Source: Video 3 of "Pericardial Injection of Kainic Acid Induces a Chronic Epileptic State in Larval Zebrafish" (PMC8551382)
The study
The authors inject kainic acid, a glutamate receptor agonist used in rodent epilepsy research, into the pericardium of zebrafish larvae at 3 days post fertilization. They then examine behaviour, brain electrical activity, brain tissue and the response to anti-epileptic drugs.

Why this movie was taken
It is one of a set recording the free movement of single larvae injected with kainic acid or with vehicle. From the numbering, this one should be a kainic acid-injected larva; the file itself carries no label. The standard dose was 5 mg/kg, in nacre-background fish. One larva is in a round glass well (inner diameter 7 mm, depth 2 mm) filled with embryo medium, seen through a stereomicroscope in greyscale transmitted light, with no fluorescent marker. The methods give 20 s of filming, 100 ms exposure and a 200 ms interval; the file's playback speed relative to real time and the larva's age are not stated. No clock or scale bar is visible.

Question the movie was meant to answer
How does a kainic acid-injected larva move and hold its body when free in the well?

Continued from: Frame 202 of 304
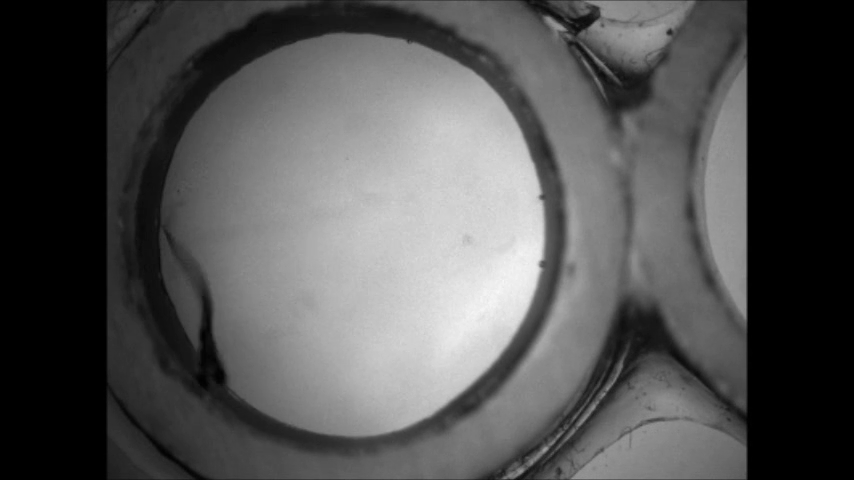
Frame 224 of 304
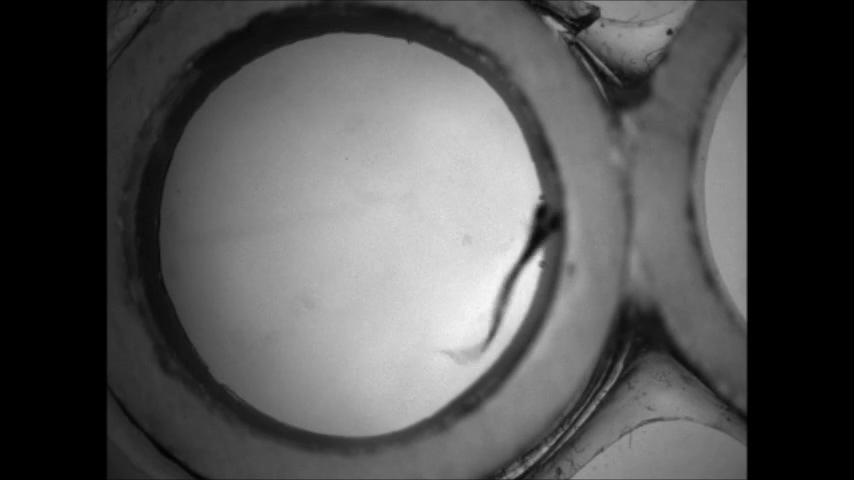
The larva's hindbrain and spinal cord turn the dash into a long, steady run: it covers a little over two body lengths in about 1.6 s. The first step is nearly half a body length, or about 8 mm/s, and the rest settle at roughly a fifth to three-tenths, or 3 to 5 mm/s. Drive therefore falls from its peak and then holds. The tail is bent or S-shaped in most exposures, its smeared tip hooking toward the glass and finally toward the well's centre, as alternating left-right contractions would leave it.

The larva rights itself during this steadier phase. At first the gut still lies toward the well's centre, with two dark lines along the trunk; within about a second the eyes are apart, the trunk is narrow and even on both sides, and it stays that way. Speed changes little meanwhile, so righting here does not depend on extra vigour.

With the preceding dash, the larva has followed roughly two-thirds of the wall. This moves closer to the rapid circling of PTZ-treated larvae, perhaps through kainic acid prolonging locomotor drive, but the course still follows the glass and no convulsion is visible.

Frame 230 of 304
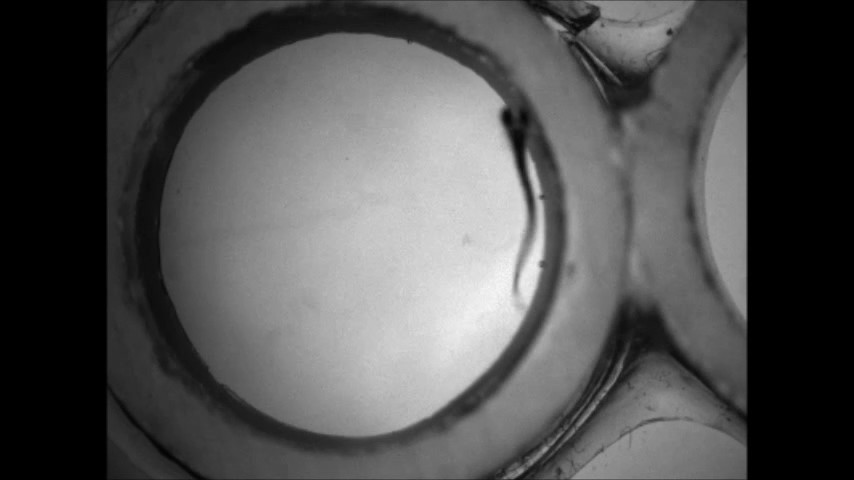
The larva's hindbrain and spinal cord hold the run at a moderate, steady drive, and balance holds with it. The larva gains roughly a fifth and then just over a quarter of a body length, or about 4 to 5 mm/s if playback is real time, close to its pace through most of the last interval. The tail end, which had hooked toward the well's centre, bows and smears with its tip toward the glass, then joins a shallow S along the body, as alternating left-right contractions caught at different phases would look.

The eyes stay side by side throughout and the trunk is narrow and even, so the larva is probably steadily back-up. Modest swimming can therefore be stable, and any vestibular disturbance by kainic acid is intermittent. The roughly 35 degree turn follows the glass, so wall-following remains sufficient, and no convulsion is visible.

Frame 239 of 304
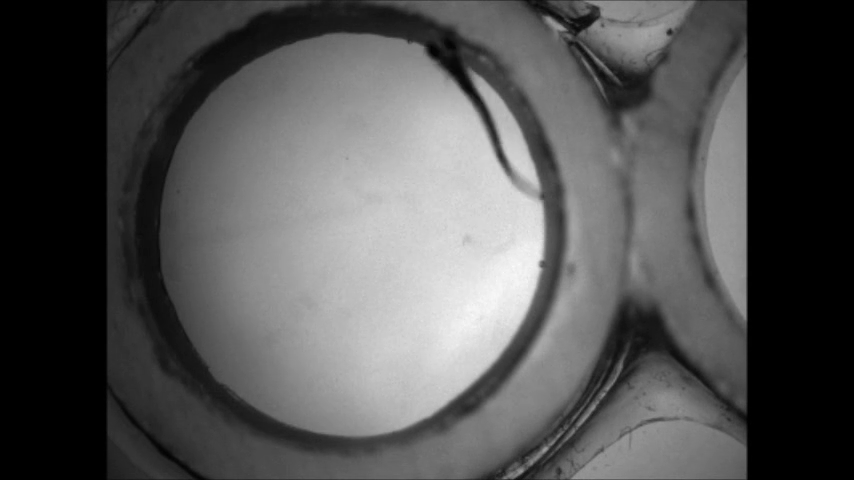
The larva's hindbrain and spinal cord keep the run going at falling drive. In three steps of about 0.2 s it gains roughly a fifth, a tenth and then nearly a fifth of a body length, or 2 to 4 mm/s if playback is real time, turning some 20 to 25 degrees with the wall. The tail end curves toward the well's centre, then meets the glass with its tip doubled, and finally sweeps out against it, as alternating left-right contractions would leave it.

The eyes stay side by side through most of this slow swimming, supporting stable back-up posture; the wall's dark rim makes the last view uncertain.

Counting the dash, the run has lasted about 3 s, though brief glides could fall between samples. Kainic acid may be prolonging locomotor drive, but healthy larvae pass through a burst-swimming stage before they beat and glide (PMC7029186), so the vehicle control must decide. No convulsion is visible.

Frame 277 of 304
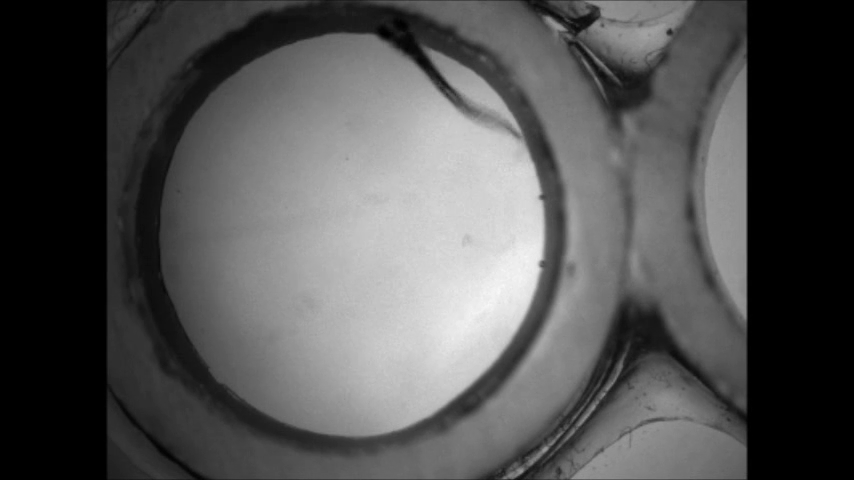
The larva's run ends, but its spinal cord keeps restarting tail beats without moving it. The larva first gains about a quarter of a body length. Its head then stays at the glass for about 2 s if playback is real time, while the tail smears, straightens, bends into an S, relaxes into a sharp, gentle curve and smears again. Motor drive therefore switches on and off, and the muscles still relax, which argues against a sustained tonic contraction. Kainic acid may be causing repeated ineffective bursts, but the larva may simply be pushing its snout into the wall. Similar stationary beating came before the second dash, and none follows here yet. The sampling cannot show whether beating is rhythmic or convulsive.

Balance largely holds this time. Where the head can be seen against the dark rim, the eyes remain apart, and the two dark lines along the trunk are nearly equal and close together, much as in the earlier upright views. At most a slight tilt shows in one relaxed moment. The steady posture of the slow run therefore outlasts the swimming, so lack of movement alone does not tip the larva.

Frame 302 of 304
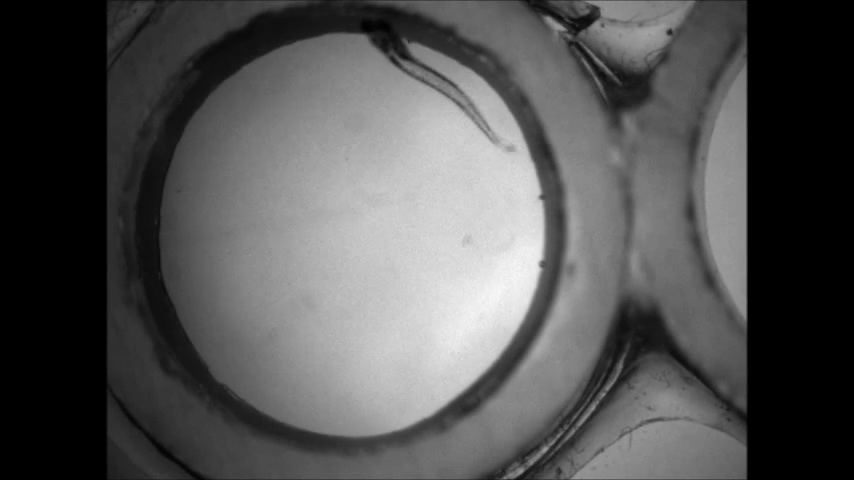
The larva's hindbrain and spinal cord let the tail rest, then restart it weakly, and no third dash follows in this interval of about 1.6 s. The tail relaxes from its smeared bend to straight and then a sharp, gentle curve, staying quiet for nearly a second. It then smears with its end toward the well's centre, straightens, and ends in a shallow S with its tip toward the glass. Opposite bends separated by relaxation fit left-right alternation better than sustained contraction, although clonic twitching could escape this sampling. The head creeps only about a tenth of a body length along the wall, so stationary beating need not build into a dash.

Balance slips again as the tail rests: the eyes close into one mass and the trunk broadens into a pale band between two dark edges. The trunk narrows once as the tail straightens, then broadens again. The gut now seems to lie toward the wall, opposite to earlier rolls, though the dark rim leaves this uncertain. Across the movie, intermittent propulsion and unstable posture are clearer than any seizure. Kainic acid may disturb both, but the vehicle control and swim-bladder state must decide.

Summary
The larva's hindbrain starts swimming, its spinal cord alternates left and right trunk muscle contraction, and its vestibular circuits correct roll. Kainic acid could overexcite all three levels. Times assume that the 304 frames play in 20 s; each separate exposure fills three frames, about 0.2 s. After a short initial advance the larva bent its tail repeatedly with little gain, then tipped onto its side and lay still there for about half a second (frames 77 to 83, 5.1 to 5.5 s). A burst by frame 89 (5.9 s) covered nearly two-thirds of a body length in one step and began a swim that lasted, with brief slowing, until a stop at frame 149 (9.8 s). A restarted swim led to a rest of about 0.6 s, then a second of weak beating. The larva then covered about one and two-thirds body lengths in 0.4 s, by frame 202 (13.3 s), and ran on at a steadier, lower speed, slowing by frame 239 (15.7 s). From about 16 s it mostly beat its tail at the wall, tipping again near the end (frames 287 to 302). It returned to its starting place by frame 143 (9.4 s), so in total it made slightly over two laps.

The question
The movie answers this partly. The larva swims in intermittent runs along the wall, alternating with tail beating that hardly moves it. It repeatedly tips and partly rights itself: side-lying in frame 86, eyes apart in frame 89, crowded in frame 143, level from about frame 212 to 278, tilted again in frame 302. The tail relaxes between bouts (frames 149, 173 and 284), so no sustained rigidity or paralysis is visible. Sampling was too slow to judge convulsions. No gas-filled swim bladder shows even in side view (frame 77), although it is plain in another larva of the set (Video_4), so the larva probably lacks that support for balance. Larvae start to maintain a back-up posture only by about 5 days (PMC10006170). The movie cannot assign these behaviours to kainic acid, because the file is unlabelled, it shows no vehicle larva, and age is unknown.

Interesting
The larva always circles the same way, keeping the wall on its right side through two laps if it is back-up (frames 1, 89, 143, 202, 302). This could reflect left-right bias in motor or vestibular drive, or simple wall-following in a well only two body lengths wide. The direction is clear, the cause uncertain. Testing many injected and vehicle larvae in wide dishes would separate these.

During the first two-thirds of the movie the larva tips with its belly toward the well's centre (frames 86, 134, 152), but at the end it seems to roll the other way (frames 287 to 302). A fixed vestibular bias would not predict that reversal, so contact with the wall or a general lack of balance may explain the tilt better than a one-sided deficit linked to circling. My confidence is moderate for the early rolls and low for the last one, where the head lies over the dark rim. Side-view filming and recording eye counter-roll would help.

The tail beats for seconds without progress (frames 17 to 56 and 245 to 275), in the first spell as bouts about a second apart. This could be clonic activity or pushing against glass; another larva of the set, also unlabelled in its file, beats its tail almost throughout with its head at the wall (Video_2). The stalled progress is fairly certain, its cause unknown. High-speed filming with motor nerve and brain recordings could decide.

